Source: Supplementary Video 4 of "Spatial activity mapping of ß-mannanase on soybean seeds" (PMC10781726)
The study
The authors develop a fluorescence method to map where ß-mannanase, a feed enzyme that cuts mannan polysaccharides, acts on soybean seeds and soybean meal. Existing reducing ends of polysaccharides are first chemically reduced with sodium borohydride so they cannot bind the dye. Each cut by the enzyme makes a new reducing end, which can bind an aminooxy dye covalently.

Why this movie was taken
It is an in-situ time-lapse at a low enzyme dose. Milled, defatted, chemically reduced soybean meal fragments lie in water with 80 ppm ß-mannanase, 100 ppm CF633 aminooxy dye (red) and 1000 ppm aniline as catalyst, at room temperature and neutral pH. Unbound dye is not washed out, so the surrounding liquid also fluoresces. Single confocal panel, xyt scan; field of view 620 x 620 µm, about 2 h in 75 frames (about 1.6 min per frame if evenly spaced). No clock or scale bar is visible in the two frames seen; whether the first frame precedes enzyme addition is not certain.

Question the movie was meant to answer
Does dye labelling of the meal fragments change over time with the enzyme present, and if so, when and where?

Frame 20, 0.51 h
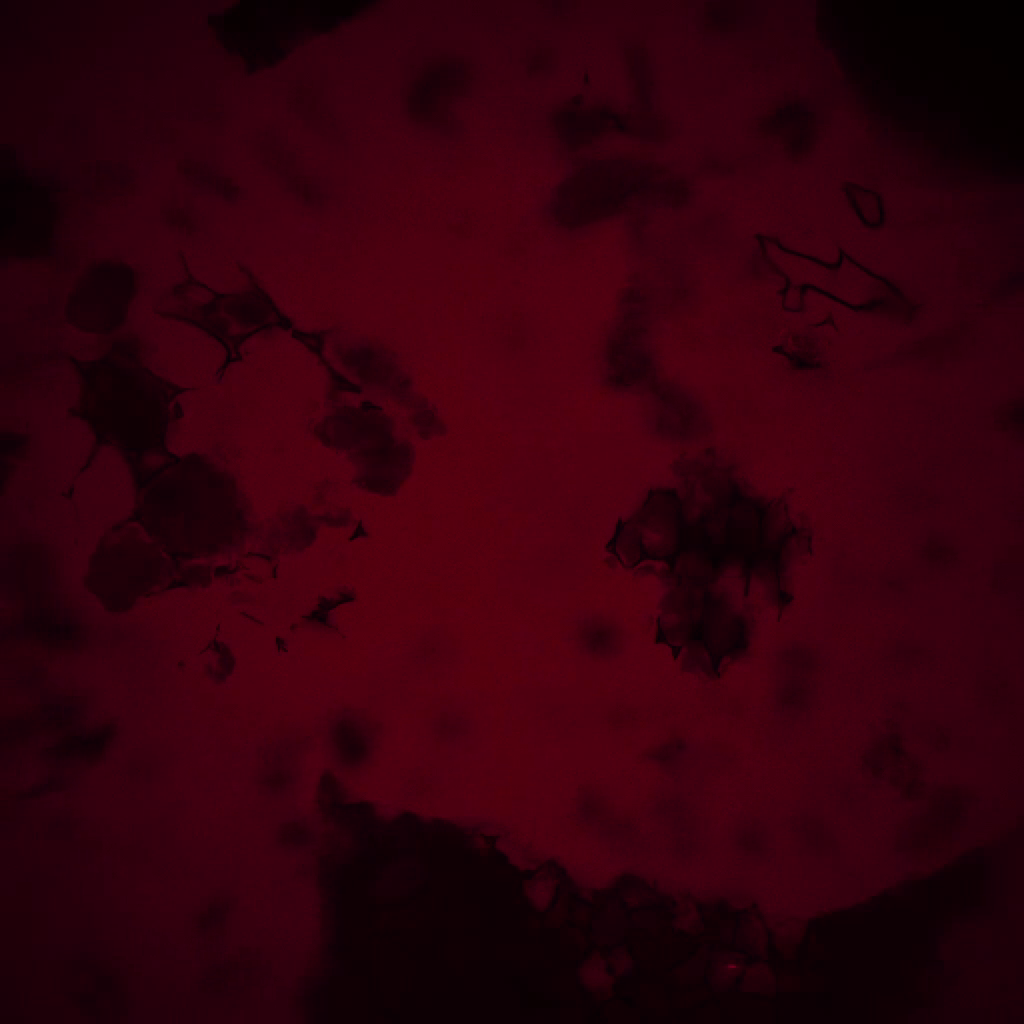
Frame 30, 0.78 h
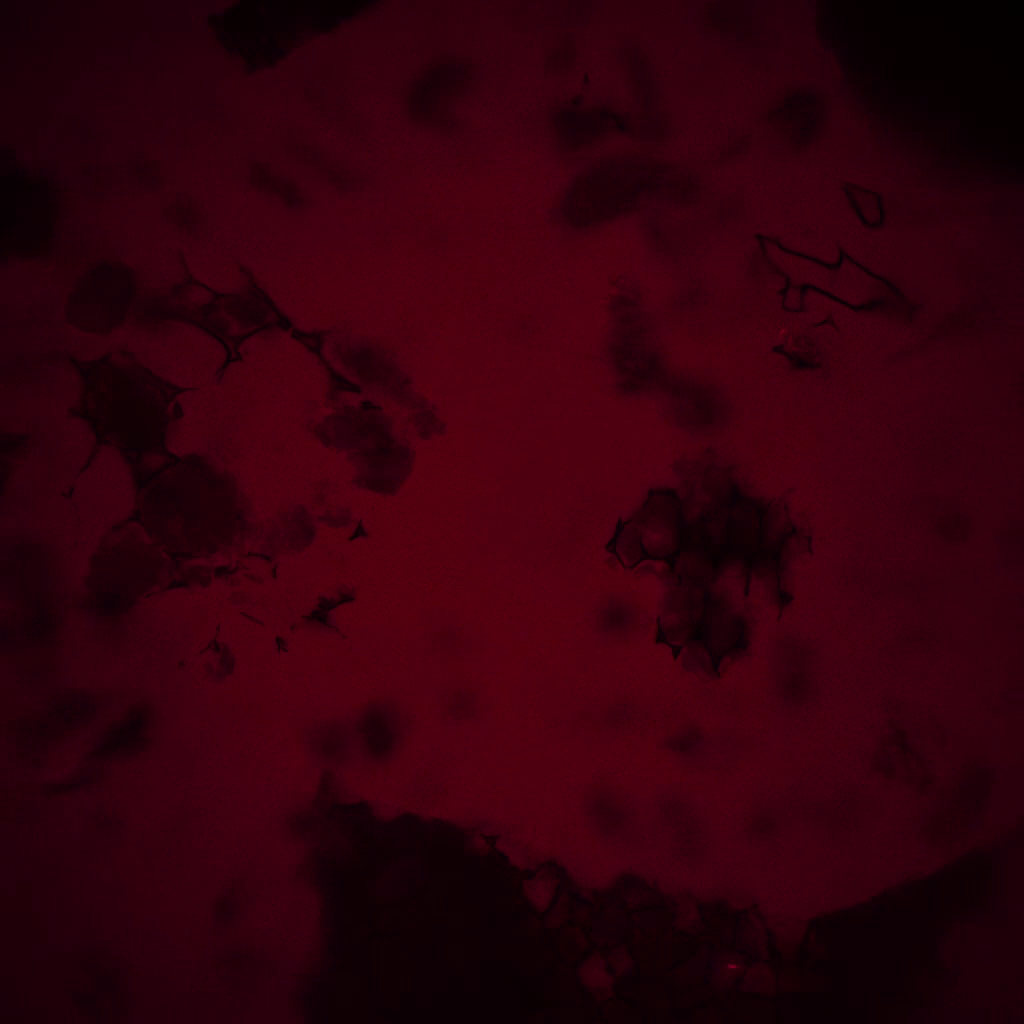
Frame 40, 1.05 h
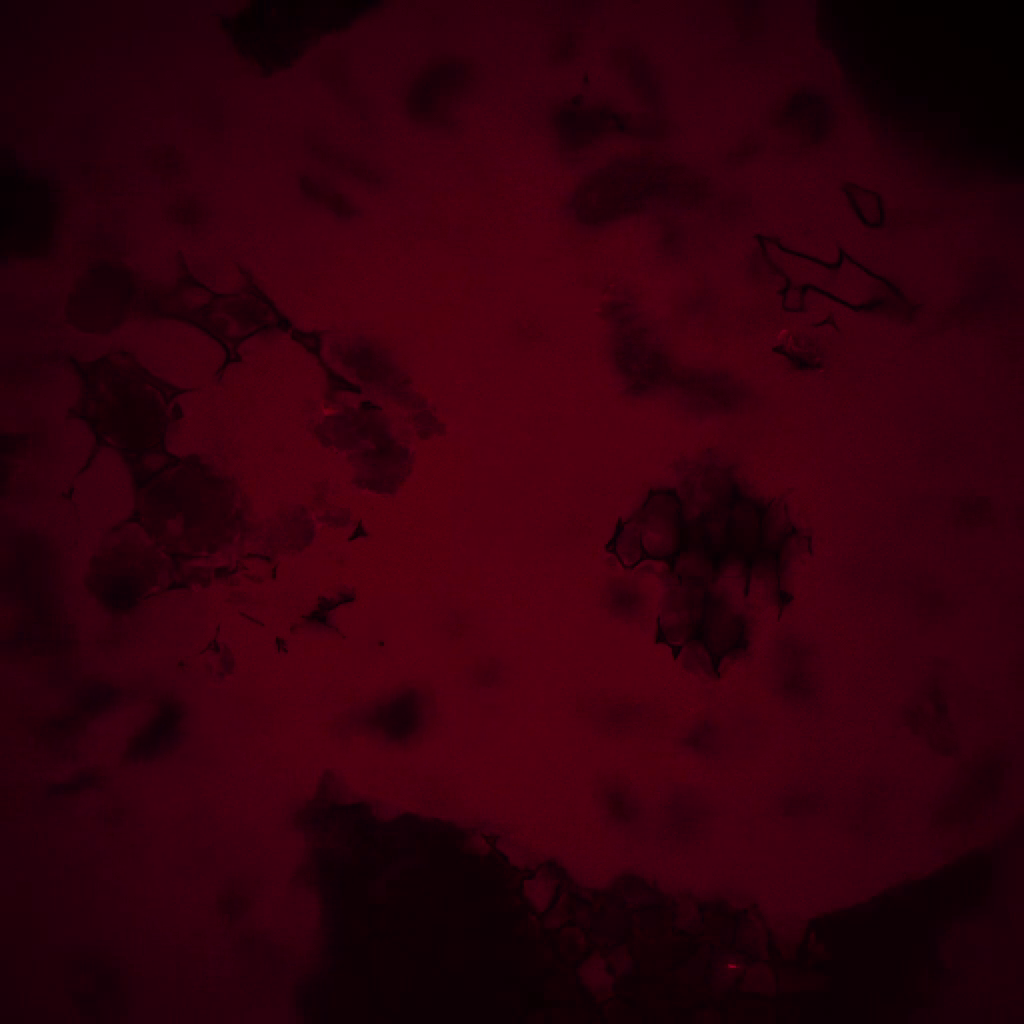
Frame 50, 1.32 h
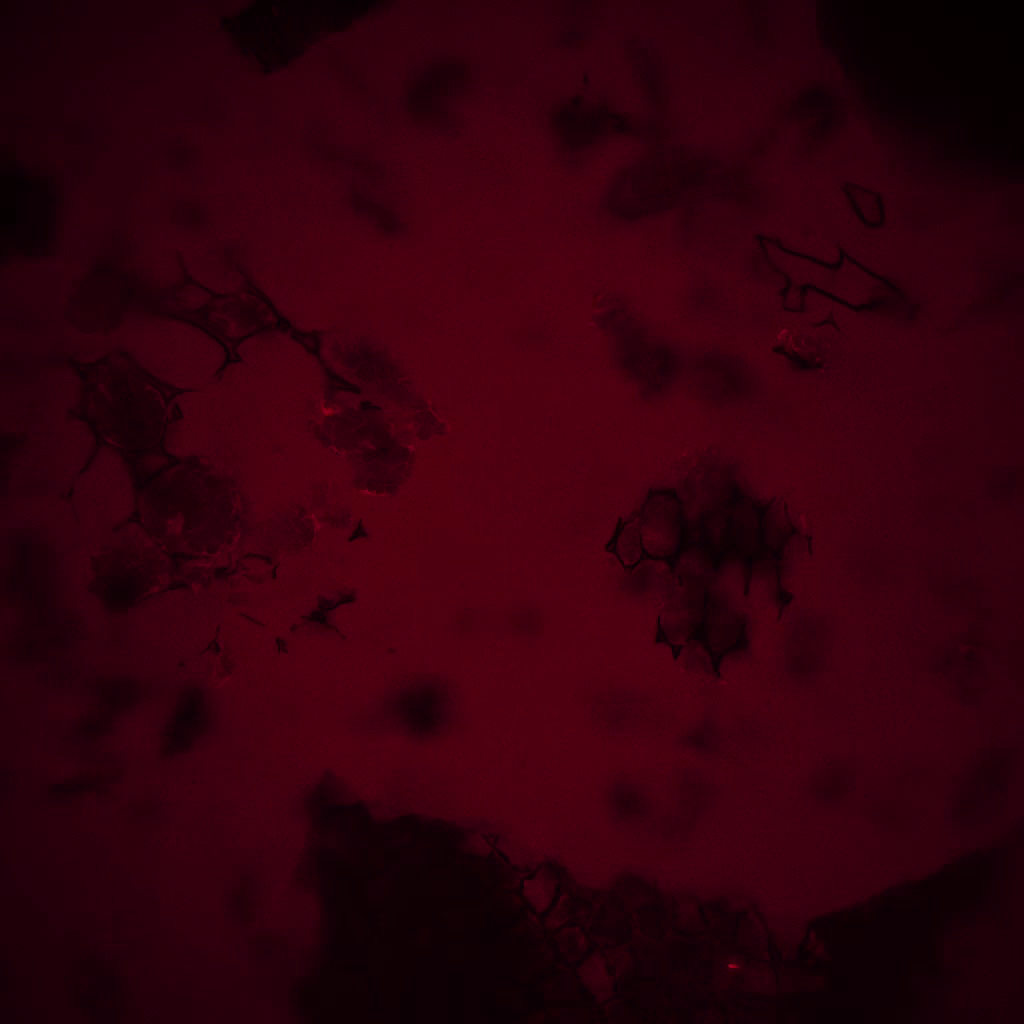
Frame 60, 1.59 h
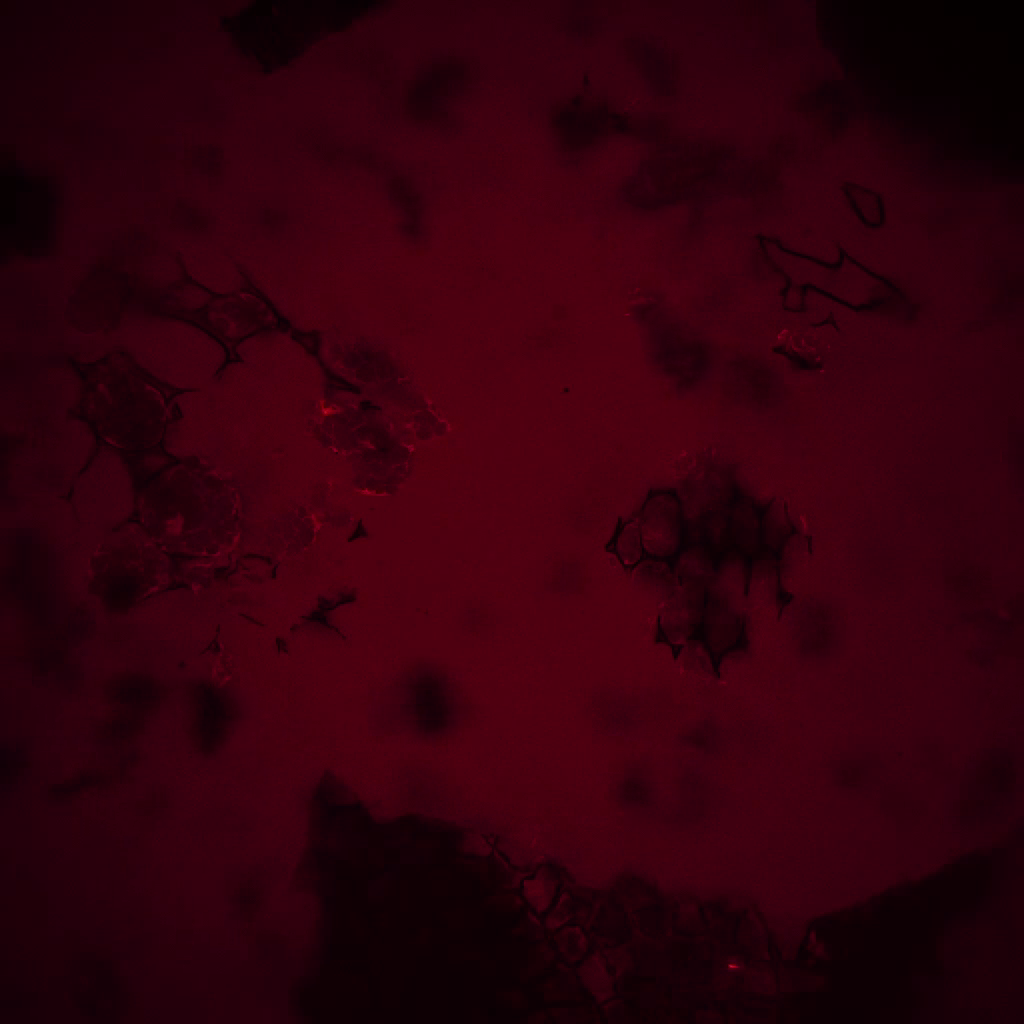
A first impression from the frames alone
Cell contents lose their darkness as granule-edge label appears, so opening of the contents may set the lag. Seen: these bodies start almost uniformly dark. From about 0.7 h they become lighter and more structured, and the star-shaped cell resolves into wall outlines with granular contents. Grains and rims brighten over the same period, and by about 1.5 h the network is clear. Established: the notes report that unreduced meal stains within a minute at these dye doses, and defatted storage protein can hydrate and partly dissolve in water. Inference: the hour-long lag may be the time needed for contents to hydrate, loosen or lose protein, exposing dye-binding surfaces. It would then not be a direct readout of mannan cutting, which changes how the time course is read as enzyme activity.

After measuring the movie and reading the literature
Dark meal contents lighten before label shows
In one film of enzyme-treated soybean meal, six of six measured dark bodies began to lighten at about 15 to 25 minutes, while bright label outshone the liquid only at about 1.5 hours, but the film and controls do not support slow soaking of the contents as the reason for the delay.

What is missing comes first. No movie of the paper shows the same meal over time without enzyme, and one red channel cannot tell bound from free dye. The cause of clearing is therefore inferred.

What is seen is solid in outline. All four named bodies begin as dark holes in glowing dye solution and lighten over two hours, the star cell from 0.24 to 0.55 of the liquid and the compact clump from 0.49 to 0.89. With two further bodies, six of six start lightening at 0.22-0.41 h, and their label outshines the liquid only at 1.41-1.57 h. The sudden texture at frame 41 is a whole-image refresh, probably compression, and the order survives allowing for it. Part of the lightening may be optical: loose dark walls also rise by 0.14, against 0.27-0.40 in the four named cores.

The order of true onset is much weaker than it looks. Measured against adjacent contents, label contrast breaks later than clearing in 42 of 61 spots, ties in 3 and is earlier in 16; against size-matched patches it is later in only 36, with a median gap of 0.14 h. Label onset is unrelated to when its surroundings cleared or how dark they were.

The soaking idea is not supported. Meal had 24 h in aqueous borohydride and seven washes. At 1000 ppm enzyme, contents stain directly after addition. Without enzyme, fragments are dark and unlabelled at 5 h, and heat-killed enzyme is reported to give no enhancement. The no-enzyme picture is a single end point of other fragments, so it does not prove that clearing needs enzyme. Protein loss was not measured.

I favour early enzyme-driven labelling that must climb out of dark contents before it exceeds the free dye. Of 54 spots starting dark, 49 are rising before 0.75 h. But a pure threshold predicts that pale-start spots appear first, and they do not: 11 such spots leave baseline at a median 1.24 h. Vacuoles also remain unlabelled in washed seeds after 20 h, so free dye entering a loosened matrix, or glow from other planes, may account for part of the clearing.

The source prints the dark-to-pale change in Fig 5 without describing or timing it. The remaining result is modest: visible label at one hour is not the first change in this film. A washed series at 0, 20, 40 and 60 min with live and heat-killed enzyme would decide it.

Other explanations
1. Hydration or protein loss of the contents sets the lag (the proposal), 0.08. For: contents lighten before visible label. Against: meal was already 24 h in aqueous borohydride plus seven washes; high enzyme stains at once; label onset does not correlate with clearing onset (rho -0.02, p 0.90) or initial brightness (rho 0.14, p 0.27); paler spots are not earlier. Not tested: protein release, live pre-soak.
2. Enzyme loosens the matrix so that free dye enters, alongside labelling, 0.25. For: broad clearing without a clear inward front, interiors stay below liquid, vacuoles unlabelled in Fig 2a. Against: clearing gain does not predict label gain (rho 0.04); authors report no structural change.
3. Focus change, settling or glow from out-of-plane label, 0.2 as main cause. For: loose wall rises by 0.14; oval, bottom mass and floaters change; Fig 5a and c contain bodies not seen in the film. Against: wall shape is stable (correlation 0.944), and cores clear by 0.27-0.40, before most wall change (wall departs at 0.73 h).
4. Codec refresh: one step only; order survives a step term.

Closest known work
Nearest: PMC10781726 (source, opened). Same experiment, 1 h onset and background limit. Left as new: timed lightening of six bodies before label exceeds the liquid, and label pixels already rising at about 0.4-0.6 h.
PMC9824682 (opened at passages): navy bean cells grow progressively more transparent as pepsin removes protein. Same: legume contents clear under an enzyme. Differs: protease, 37 C, no dye exclusion or label timing.
PMC5826215 (opened at passages): time-lapse of enzyme fluorescence in maize walls and cavities. Same: local kinetics in situ. Differs: substrate, enzyme, signal.
PMC6169017 (abstract opening only): probe mobility and nanopores in poplar walls. Differs: wood, no labelling of cut ends.
PMC8999119 (abstract opening only): soybean protein storage vacuoles by confocal, no enzyme time course.

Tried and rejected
Rejected: liquid dimming as the cause (raw cores rise); drift; codec refresh as the whole effect; clear inward diffusion front (star and upper-clump shells start within about 0.1 h); initial darkness, clearing onset or clearing gain as predictors of label. Withdrawn on recheck: the view that loose walls barely change, since their pixels rise 0.14; and that the lag is mostly a threshold, since pale-start spots are not earlier. Automatic masking of all dark bodies mixed in drifting floaters and was not relied on. Searches found no report of this order.

